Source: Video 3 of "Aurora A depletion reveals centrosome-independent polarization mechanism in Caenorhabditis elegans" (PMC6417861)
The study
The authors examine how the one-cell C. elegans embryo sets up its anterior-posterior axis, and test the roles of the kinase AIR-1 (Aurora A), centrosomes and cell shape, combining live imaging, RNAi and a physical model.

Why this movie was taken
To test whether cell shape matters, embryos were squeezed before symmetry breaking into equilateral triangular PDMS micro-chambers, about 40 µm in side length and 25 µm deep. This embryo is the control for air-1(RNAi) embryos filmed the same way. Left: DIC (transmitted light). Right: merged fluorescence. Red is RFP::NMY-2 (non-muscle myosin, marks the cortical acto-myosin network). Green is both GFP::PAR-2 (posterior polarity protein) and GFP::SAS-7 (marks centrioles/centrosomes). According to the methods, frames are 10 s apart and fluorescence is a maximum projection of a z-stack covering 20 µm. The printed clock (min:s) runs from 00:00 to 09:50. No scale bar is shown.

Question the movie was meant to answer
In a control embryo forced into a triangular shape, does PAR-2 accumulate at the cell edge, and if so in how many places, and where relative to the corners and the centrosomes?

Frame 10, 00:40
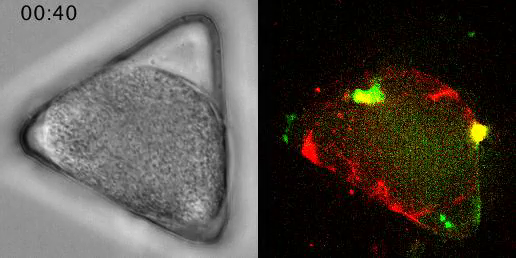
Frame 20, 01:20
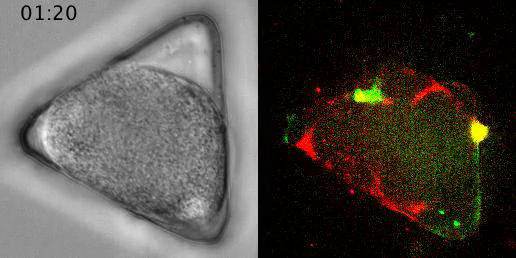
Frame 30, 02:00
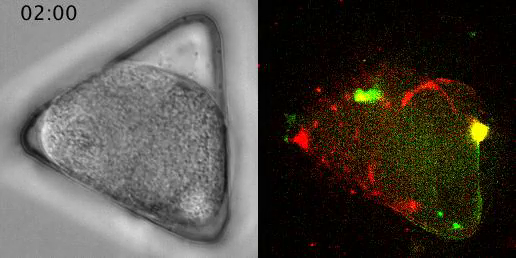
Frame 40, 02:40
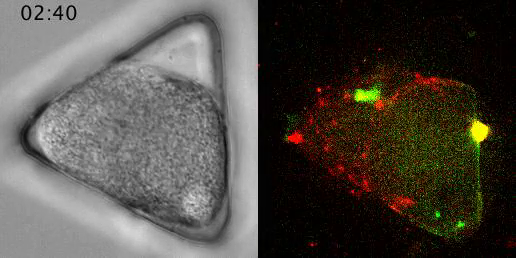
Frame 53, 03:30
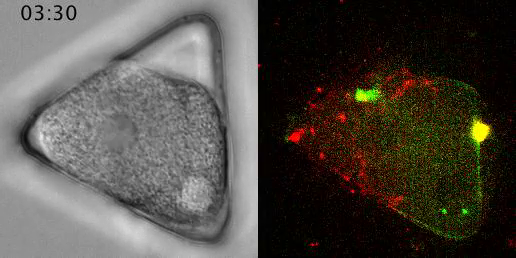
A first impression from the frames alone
The polarity axis turns from the centrosome corner onto the line from far tip to adjacent edge. Seen: clearing starts at the centrosome corner, so the initial axis points from that corner across the cell. By 04:50 the border crosses the cell roughly parallel to the adjacent edge, and the PAR-2 midpoint sits on that edge rather than at the starting corner. Most of the change comes from the rounded-edge myosin moving far while the long-side border moves little. Established: in ovoid zygotes an off-axis start is corrected toward the long axis, with flow contributing. Inference: this cell may perform the same correction in a triangle, choosing a short border around the far tip, so that 'side' versus 'corner' outcomes could be stages of one reorientation rather than two classes.

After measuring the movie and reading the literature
Posterior protein cap spreads from corner along edge
In one worm egg squeezed into a triangle, the protein marking the rear starts at a corner and the lower part of the neighbouring edge and its centre then shifts along that edge, but plain equal spreading from that start predicts much the same border, so active steering by cell shape is not shown.

The tests that the claim most needs cannot be run: no other control triangle was released, the z-stack is projected, and no triangle with weakened flow but normal centrosome signalling is available. Everything below is from 1 of 1 control embryo, and the test that could be run came out against steering.

A worm zygote normally corrects an off-axis start, and the first reader proposed the same in a triangle. The PAR-2 vector does move, from 48-55 deg, near the centrosome corner, to 18-21 deg at 280 s. Later angles depend on the baseline. Applied to an ovoid control, the method finds a vector that settles on the long axis, so it can see convergence.

The border gives a different picture. On the outline, the line between the myosin fronts stays at 13-27 deg throughout. PAR-2 at the first frame already covers the corner and the lower edge, and its thresholded midpoint lies on the edge from 40 s without a trend. Hiding the polar body alone would move the angle of a uniform early domain from 28 to 44 deg. On a face, a weak arc cuts off the corner at 10-50 s and a later border runs parallel to the edge. That supports a turn, but the arc is clear in two frames and may lie on another face.

The border becomes almost the shortest one for its area, falling from about the 40th to the 2nd-3rd percentile. I tested whether this needs steering. Equal spreading both ways from the midpoint of the first myosin fronts gives the same fall and a similar direction; starting exactly at the corner does not. The upper early front may be hidden by the polar body, so the true start site is uncertain. Equal spreading does not by itself turn PAR-2, so delayed filling or masking is also needed.

The best reading is therefore spreading from an off-centre start, with PAR-2 filling in late on the upper right. Steering by shape remains possible, not shown. Cause and mechanism are untested. The two air-1(RNAi) triangles differ in genotype and domain number and do not decide it.

The paper scores triangles at one time point and shows the correction in ovoid eggs; its Appendix models triangles in 1D for domain number. Corner retention here gives no support to 'side' and 'corner' being stages. The nearest later paper I opened, PMC13630317, models border-shortening convergence in ovoid eggs. What remains new is one descriptive time course.

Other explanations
1. Axis convergence steered by flow and border shortening (about 20%). For: PAR-2 vector turns; face border turns; final border near the shortest chord. Against: the null gives the same border without steering; outline chord does not turn; projected long axis is 26-30 deg and the vector passes it without demonstrably stopping. Required tests not possible here: z-resolved domains, many control triangles, weakened flow.
2. Projection, masking and shape change alone (about 20%). For: uniform-domain masking shift 28 to 44 deg; faint early PAR-2; outermost green contour at upper right about 10-16 px further out by 40-120 s. Against: the vector also falls between 120 and 280 s under a fixed mask.
3. Curvature preference at the upper-right corner may add to any of these: late PAR-2 is brightest there (16.5 against 7-11 at the lower corner). Not excluded.
4. Whole-cell rotation in the plane: unlikely, polar body and debris stay fixed; other axes untested.
'Side' and 'corner' classes as stages of one process: no evidence in 1 of 1 embryo. It keeps PAR-2 in its corner, and Figure 3C scores one time point by whether any corner holds PAR-2.

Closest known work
Nearest: PMC6417861 (source; passages and figures opened): lateral domains relax to the nearest pole in ovoid zygotes; triangles scored at one time point.
PMC13630317 (passages opened): model plus example embryo, convergence by anisotropic tension minimising border circumference, ovoid egg. It cites Bhatnagar et al. 2023, Curr Biol, 'Axis convergence in C. elegans embryos', which I did not find or read.
PMC6985163 (passages opened): interface-length minimisation selects the long axis; theory in ellipses and spheroids.
PMC11194556 (two passages): AB-cell rotation at cytokinesis, a different process.
PMC6053242: search abstract only.
Left as new: only a PAR-2 and myosin time course in one triangular control embryo; no such time course turned up in the searches.

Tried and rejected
The border-shortening argument of my first draft: an unsteered spread gives the same fall. Myosin-mass centroid: bright debris and tip blob dominate. First PAR-2 vector: centrosomes unmasked, redone in a check. PAR-2 edge midpoints: weak as a time course because the upper edge is missed at higher thresholds and the polar body hides contour 160-195, but kept as evidence against. Video 4 vectors before about 5 min and Video 1 vectors before 160 s follow centrosomes, debris or weak signal. Late red chords at the lowest threshold jump to other signal.

